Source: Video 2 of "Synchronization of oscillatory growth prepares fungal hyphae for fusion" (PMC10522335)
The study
The authors film living hyphae of the nematode-trapping fungus Arthrobotrys flagrans carrying fluorescently tagged proteins, to study how hyphal tips signal when they grow alone and when other hyphae are nearby.

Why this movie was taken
It is part of the description of where the protein SofT is found in hyphae growing near one another. SofT is needed for cell fusion in filamentous fungi; its molecular function is unknown. Green is SofT tagged with GFP (the movie label writes GFP-SofT), in an otherwise normal strain with the tagged gene under its own promoter. Hyphae grow on thin low-nutrient agar; confocal microscope, 63x oil objective, 488 nm laser. One fluorescence panel; the opening has a text label at its left, calling this a hyphal fusion event, and the panel's size and position differ later in the file. The printed clock runs from 00:00 to 72:25, apparently min:s; the frame interval is not stated. Scale bar 5 µm.

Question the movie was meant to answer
Where is SofT-GFP in each hypha over time, especially at the tips, and how do the hyphae behave towards one another?

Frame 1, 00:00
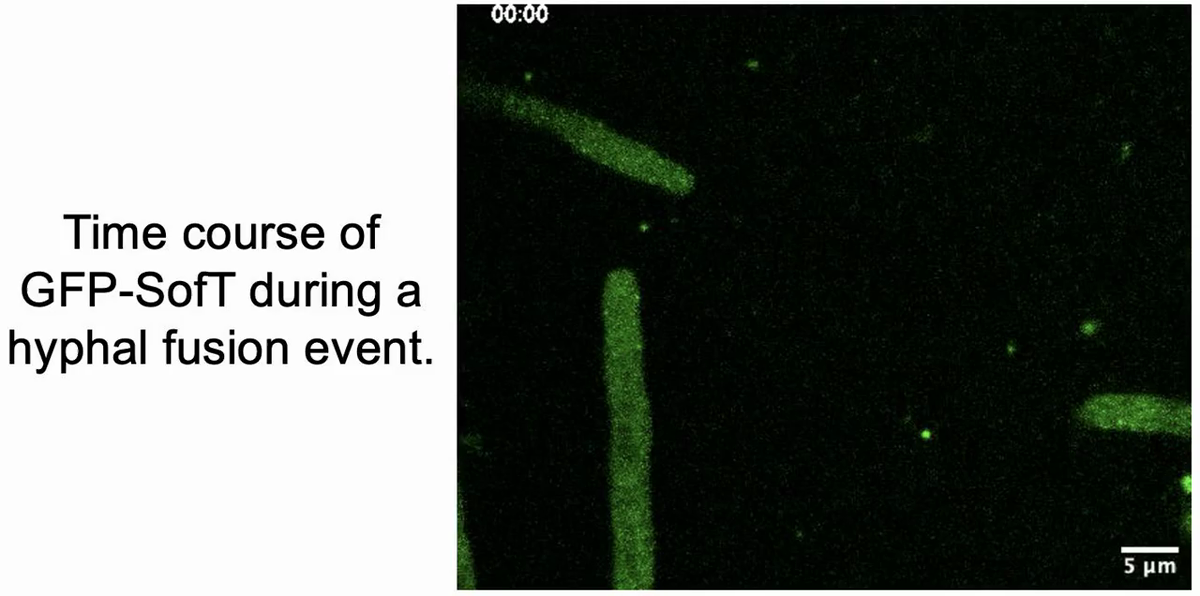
Hyphae of *Arthrobotrys flagrans* are tubular cells that extend only at their tips, where secretory vesicles carried along the cytoskeleton deliver new membrane and wall material. To join into a network, two hyphae must sense each other, redirect growth, make contact, dissolve the walls between them and merge their membranes. SofT is required for this fusion. In germlings of the related fungus *Neurospora crassa*, its homologue SO and the MAP kinase MAK-2 are recruited to facing tips in alternation, as if the cells took turns sending and receiving a signal. The movie can test whether SofT is also recruited to tips here, and whether that depends on a partner.

At the start, the hyphae hold SofT mostly as a dispersed cytoplasmic pool: GFP fills each tube fairly evenly, with no distinct cap at any of the three visible tips. Two tips lie only about 10 µm apart, but the hyphae approach at an angle rather than head-on, and the third tip is about 40 µm away. The upper hypha dims away from its tip, probably because it leaves the focal plane. One frame cannot show whether the hyphae are growing or already signalling; SofT could be between pulses of recruitment, or not yet engaged.

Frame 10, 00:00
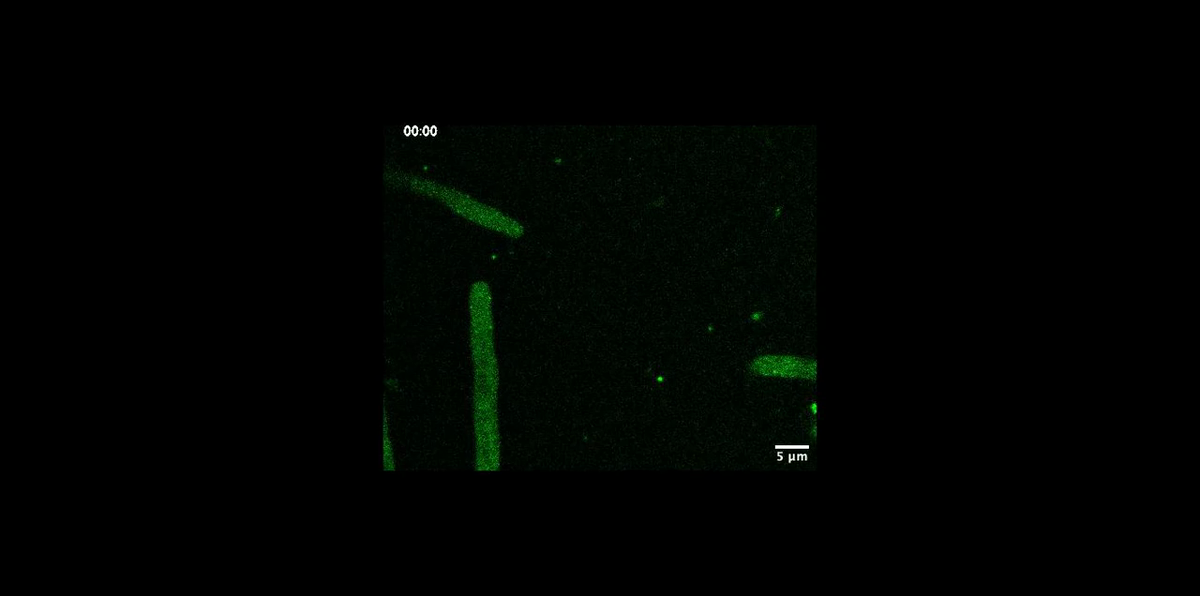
The hyphae have not done anything new: the clock still reads 00:00, and the same three tips hold the same positions, with the nearest pair still about 10 µm apart by the scale bar. The hyphae look smaller and slightly dimmer only because the panel is displayed differently, so this is neither retraction nor loss of SofT.

SofT therefore remains in its starting state, spread through the cytoplasm with no clear cap at any tip. This gives no information yet on growth, attraction or recruitment. If the nearby tips are signalling to each other, later frames should show SofT gathering at one or both apices, or growth bending toward the partner. The more distant hypha offers a useful comparison, since a cap appearing there too would suggest that recruitment does not need a close partner.

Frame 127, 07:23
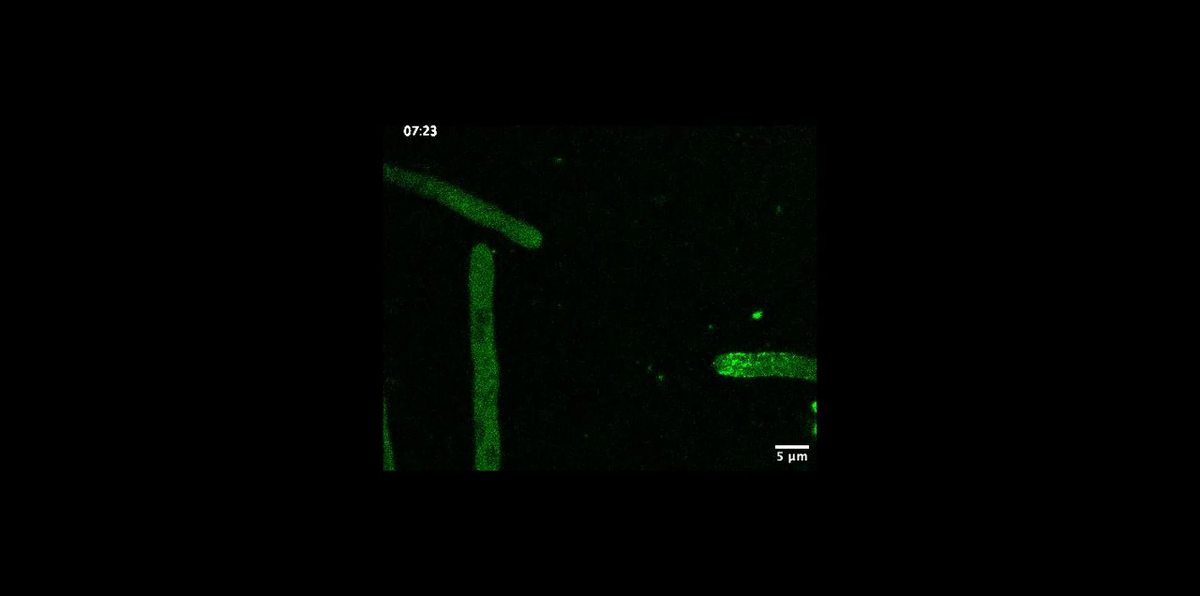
All three hyphae are extending at their tips, but only one is pulsing SofT. In the right-hand hypha, about 30 µm or more from the others, SofT gathers into bright patches at the apex and along the cell edge and then disperses, four times over: the bursts peak at about 00:37, 03:00, 05:15 and 07:23, roughly 2.25 min apart, each lasting well under a minute. So regular a reversal suggests an oscillator that binds SofT to the membrane, or to structures just beneath it, and releases it again, rather than new synthesis. A close partner therefore seems unnecessary, although one outside the field cannot be excluded.

The lower and right-hand tips have advanced about 5 to 6 µm and the upper one about 3 µm, all nearly straight. The lower hypha now points at the upper one's flank, about 3 µm away, because the upper tip has grown past it; neither has turned toward the other. The close pair keeps SofT cytoplasmic throughout, so proximity alone has not triggered recruitment. Dark rounded areas in the lower hypha are probably vacuoles or nuclei excluding SofT.

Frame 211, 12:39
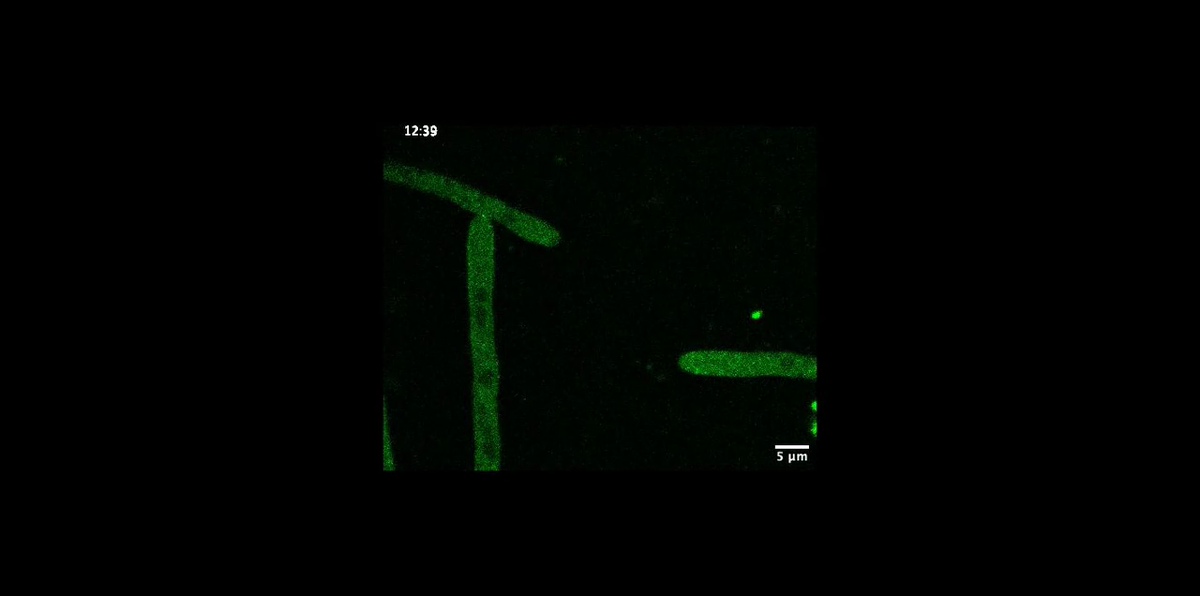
The lower hypha grows straight into the flank of the upper one, making a tip-to-side contact between about 10:54 and 11:46. Its tip has advanced roughly 4 µm with no clear turn, so this could be chance collision or weak attraction. The upper tip meanwhile adds about 3 µm and still does not turn back. By 12:39 the upper hypha looks slightly bowed at the contact, perhaps pushed by the growing tip. A faint bright dot sits at the junction near 12:30, possibly early SofT recruitment, but there is no cap. Touching is not yet fusion: the wall boundary probably persists, and because both cells carry the tag, GFP alone could not reveal cytoplasmic mixing.

The right-hand hypha keeps its own rhythm through this collision. Its SofT patches have dispersed by 08:16, return with a peak near 09:38, disperse again and peak once more near 12:09, so the spacing stays close to 2.25 min. The tip extends at about 1 µm/min through both the loaded and the empty phases, so membrane-bound SofT is not needed continuously for growth.

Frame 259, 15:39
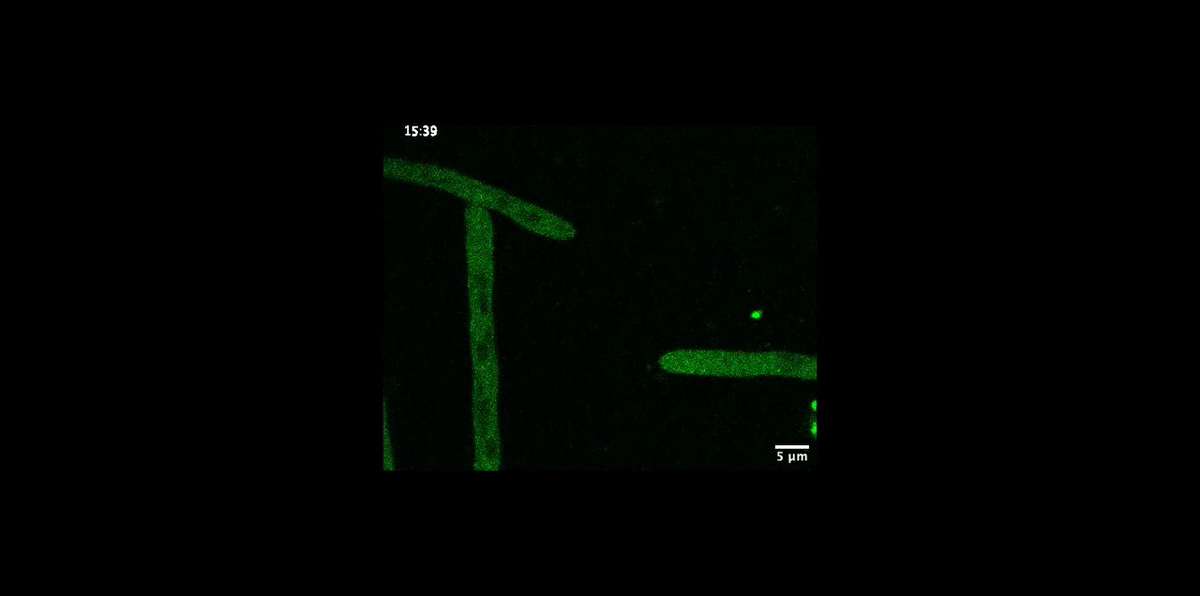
The lower hypha has not fused after contact; it keeps growing against its neighbour and pushes it aside. Its apex advances about 2 µm and becomes blunter, while the upper hypha is displaced by a similar amount at the junction and the distant hypha keeps its course, so this is not stage drift. Turgor-driven tip extension meeting a flexible, weakly anchored tube would probably do this. The upper tip still extends, by about 2 µm, without turning back. The faint junction dot seen earlier does not persist, so it is weak evidence for recruitment; SofT in both touching hyphae remains cytoplasmic, and no wall opening is evident.

The distant hypha recruits SofT again: patches appear at its apex and along its edges around 14:09 to 14:24, fade by 14:39 and are mostly dispersed by 15:39. This burst falls about 2.25 min after the one near 12:09, so it fits the steady rhythm this tip has kept from the start, still without a close partner. The tip keeps growing at about 1 µm/min throughout.

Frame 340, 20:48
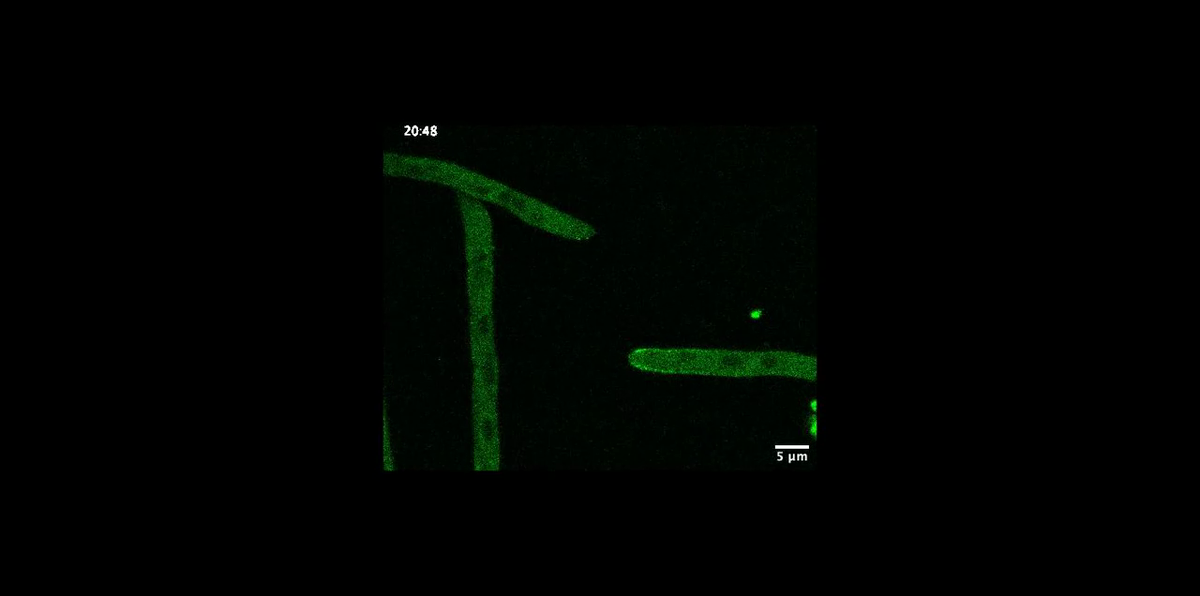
The right-hand hypha goes on switching SofT between apex and cytoplasm at a steady pace. Patches line its tip and flanks with peaks near 16:24, 18:47 and 21:00, about 2.25 min apart, and largely disperse in between, as at 18:10 and 19:55. Such regular reversals suggest cycles of membrane binding and release, perhaps driven by delayed feedback. The tip still extends at about 0.9 µm/min and has come within about 20 µm of the upper tip, so it is less isolated than before, yet its rhythm has not changed. The upper tip adds about 3 µm and shows faint apical dots at 20:48, too weak to call recruitment.

The lower hypha's blunt apex skews along its neighbour's flank, away from the upper tip, and dims. It is probably sliding along or under the other tube. Neither SofT accumulation nor a wall opening appears at the junction, so this still looks like collision rather than fusion.

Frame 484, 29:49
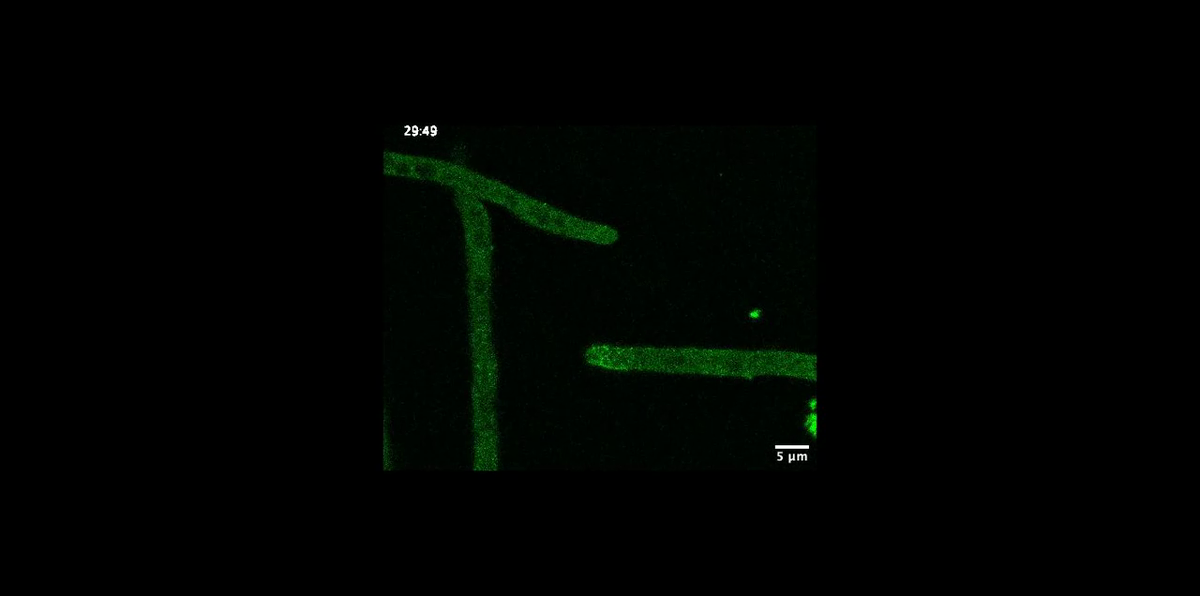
The lower hypha seems to be crossing its neighbour rather than fusing. From about 26:49 a faint, blurred GFP signal appears on the far side of the upper hypha, in line with the lower one, and is clearer by 29:49. Its tip has probably slipped under or over the other tube and kept growing out of focus. SofT does not accumulate at the junction.

The right-hand hypha recruits and releases SofT four more times, with peaks near 23:30, 25:48, 27:41 and 29:49, so the rhythm stays at about 2.1 to 2.25 min. At the last peak strong speckles cover the tip; they probably show cortical SofT partly face-on, since a slightly shifted focal plane would also explain the fainter dark organelles.

That tip advances about 6 µm, slowing to roughly 0.7 µm/min. The upper tip adds about 3 µm but levels out instead of heading toward it, so cycling here is not accompanied by mutual homing.

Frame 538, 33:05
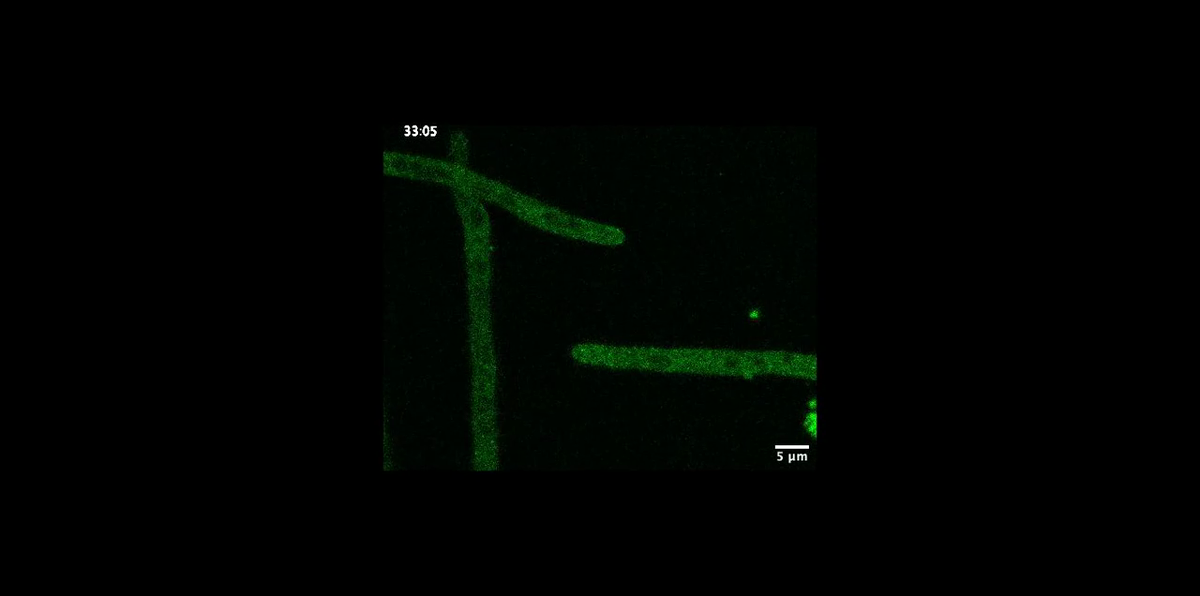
The right-hand hypha releases SofT from its tip, then recruits it again. The strong apical speckles of 29:49 are almost gone by 30:19, begin to regather at the apex around 31:27, peak at 32:04 along the tip and flanks, and have largely dispersed by 32:34. The two peaks are about 2.25 min apart, which supports the earlier 2 to 2.5 min rhythm. Loss within 30 s is too fast for ordinary protein turnover and suits release of cortical SofT back into the cytoplasm.

That tip extends steadily by about 2 µm with no clear turn. It has passed the upper tip and now points at the lower hypha's flank, about 12 µm ahead. The upper tip adds about 1 µm and shows weak apical specks around 31:27 and 32:34, too faint to establish cycling or alternation.

The lower hypha's far-side extension becomes clearer and lengthens by roughly 1.5 µm, strengthening the case for crossing; the junction still gathers no SofT.

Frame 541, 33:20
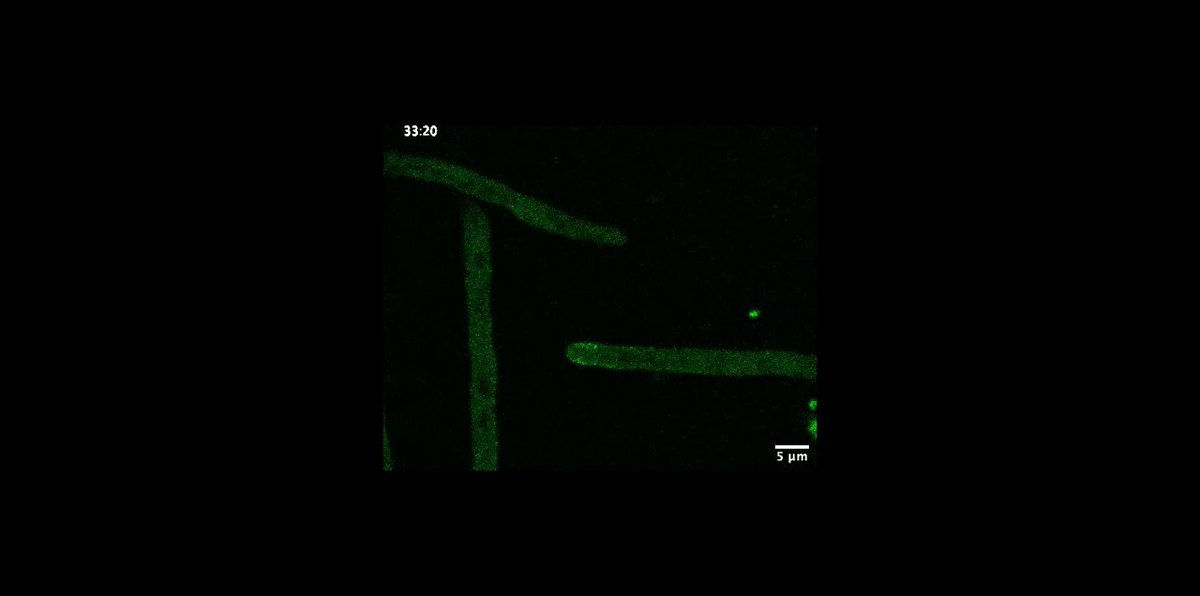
The right-hand hypha shows SofT along its tip cortex again, with specks lining the apex and flanks at 33:12 and 33:20 after an even cytoplasmic signal at 33:05. All the hyphae and the surrounding debris dim together in a single 7 s step, and the lower hypha's far-side extension disappears at the same moment, so the recording was probably refocused here. The specks come only about 70 to 80 s after the 32:04 peak, too soon for the steady rhythm, and the tip appears to jump forward by nearly 1 µm, more than a minute's growth. A short unrecorded pause, which a clock counting frames would hide, could explain both; alternatively the new plane simply cuts the tip where its cortex is easier to see. The early burst is therefore not evidence that the oscillator changed.

The lower hypha's far-side extension vanishes abruptly while the upper hypha stays visible. That fits a segment lying at another depth, as expected from crossing, rather than retraction. SofT still does not gather at the junction or the upper tip.

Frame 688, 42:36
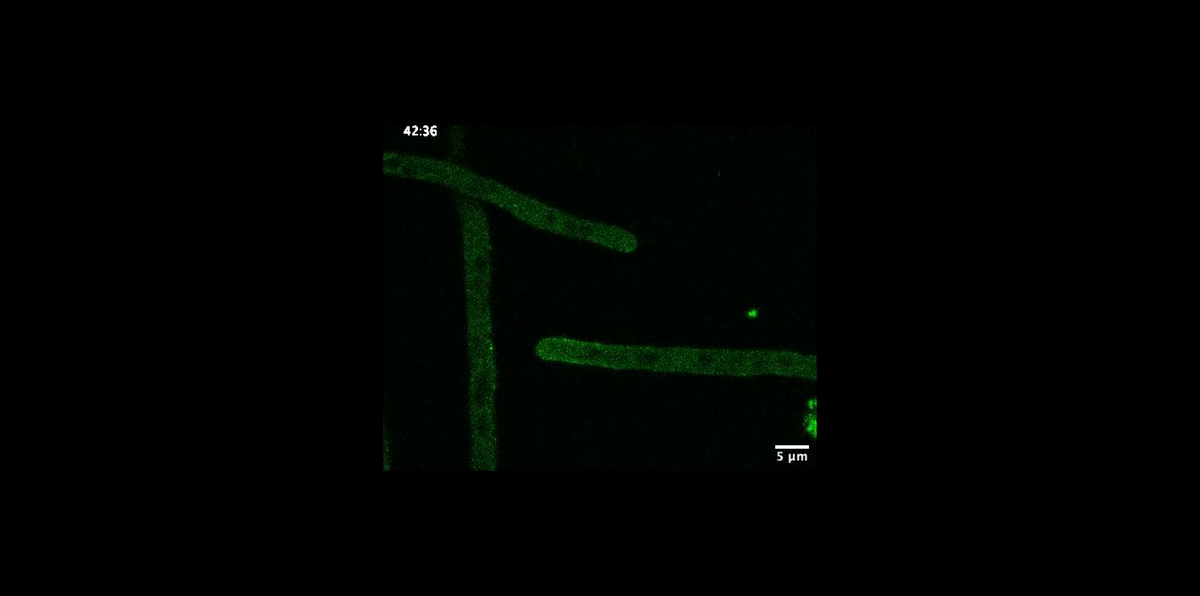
The right-hand hypha approaches the lower hypha's flank, and the flank begins to pulse SofT on the same beat. The tip gathers SofT at its apex and sides near 33:27, 35:34, 37:50, 39:57 and 42:05, about 2.1 min apart, and disperses it between. The lower hypha's side facing it brightens with small specks after each burst, near 34:12, 36:27, 38:42, 40:35 and 42:35, some 30 to 50 s later. The flank specks are faint, and at first some also lie farther along the edges, so this is early recruitment rather than a defined site; but the side nearest the tip keeps the rhythm best, while stretches of flank farther away do not keep it clearly. A cue from the tip is a probable cause.

The tip advances about 4.5 µm, slowing to roughly 0.5 µm/min, and remains nearly straight, so attraction is not evident. About 6 µm now separates it from the flank.

The upper tip has also started to pulse, with apical rims near 34:27, 36:42, 38:57 and 41:05, about 2.2 min apart, while adding only about 1.5 µm. The lower hypha's far-side extension reappears, supporting crossing rather than retraction.

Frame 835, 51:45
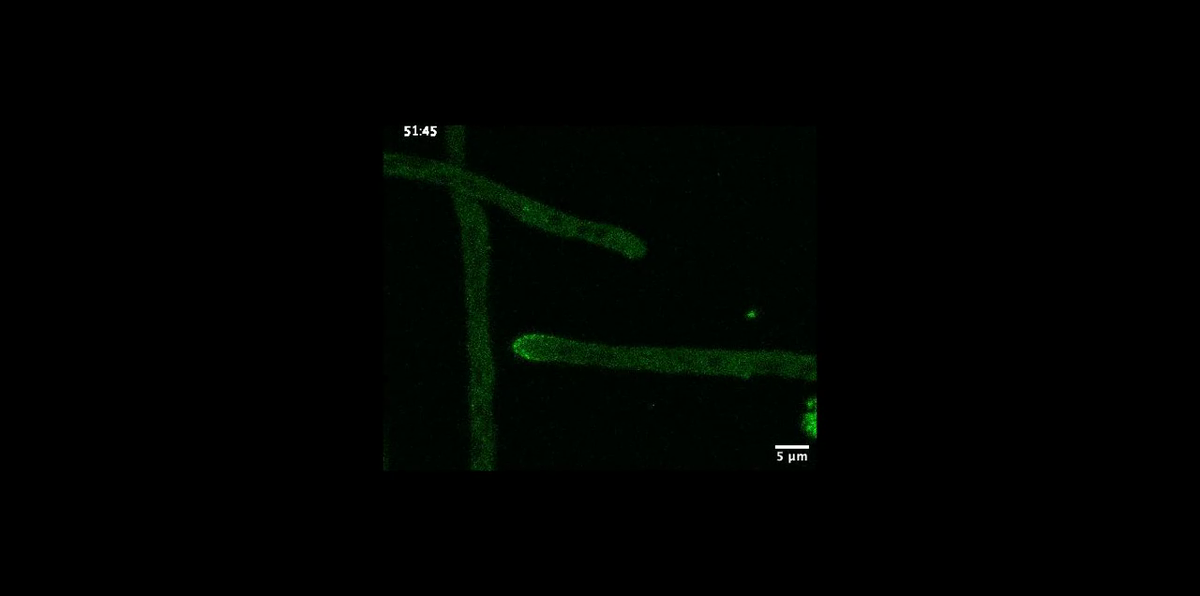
The lower hypha answers the approaching tip: SofT gathers repeatedly as a row of specks along the flank facing it, most clearly near 48:29 and 50:14, with weaker rows near 44:28 and 46:28, and fades between. Its position, opposite a tip only about 3 to 4 µm away, and the shared beat of about 2 min make local signalling more convincing than scattered specks would. This suggests that a mature side wall, not only a growing apex, can assemble SofT.

The right-hand tip loads SofT near 44:13, through about 45:30 to 46:40, then near 48:14, 49:30 and 51:15 onward, with dips at 47:07, 48:52 and about 51:00, although it now keeps more SofT between bursts than before. Flank peaks follow tip peaks by about 15 to 60 s, so the two are offset but overlap: both are loaded around 48:25 and 50:10. That is coordination without strict alternation. The tip slows to about 0.4 µm/min, perhaps as it prepares to make contact, and keeps a nearly straight course.

The upper tip pulses strongly as well, near 43:20, 45:36, 47:43 and 49:44, so it too can recruit SofT. Its period stays near 2.2 min and its phase slips relative to the pair, so it appears to run independently. No new contact or fusion is visible.

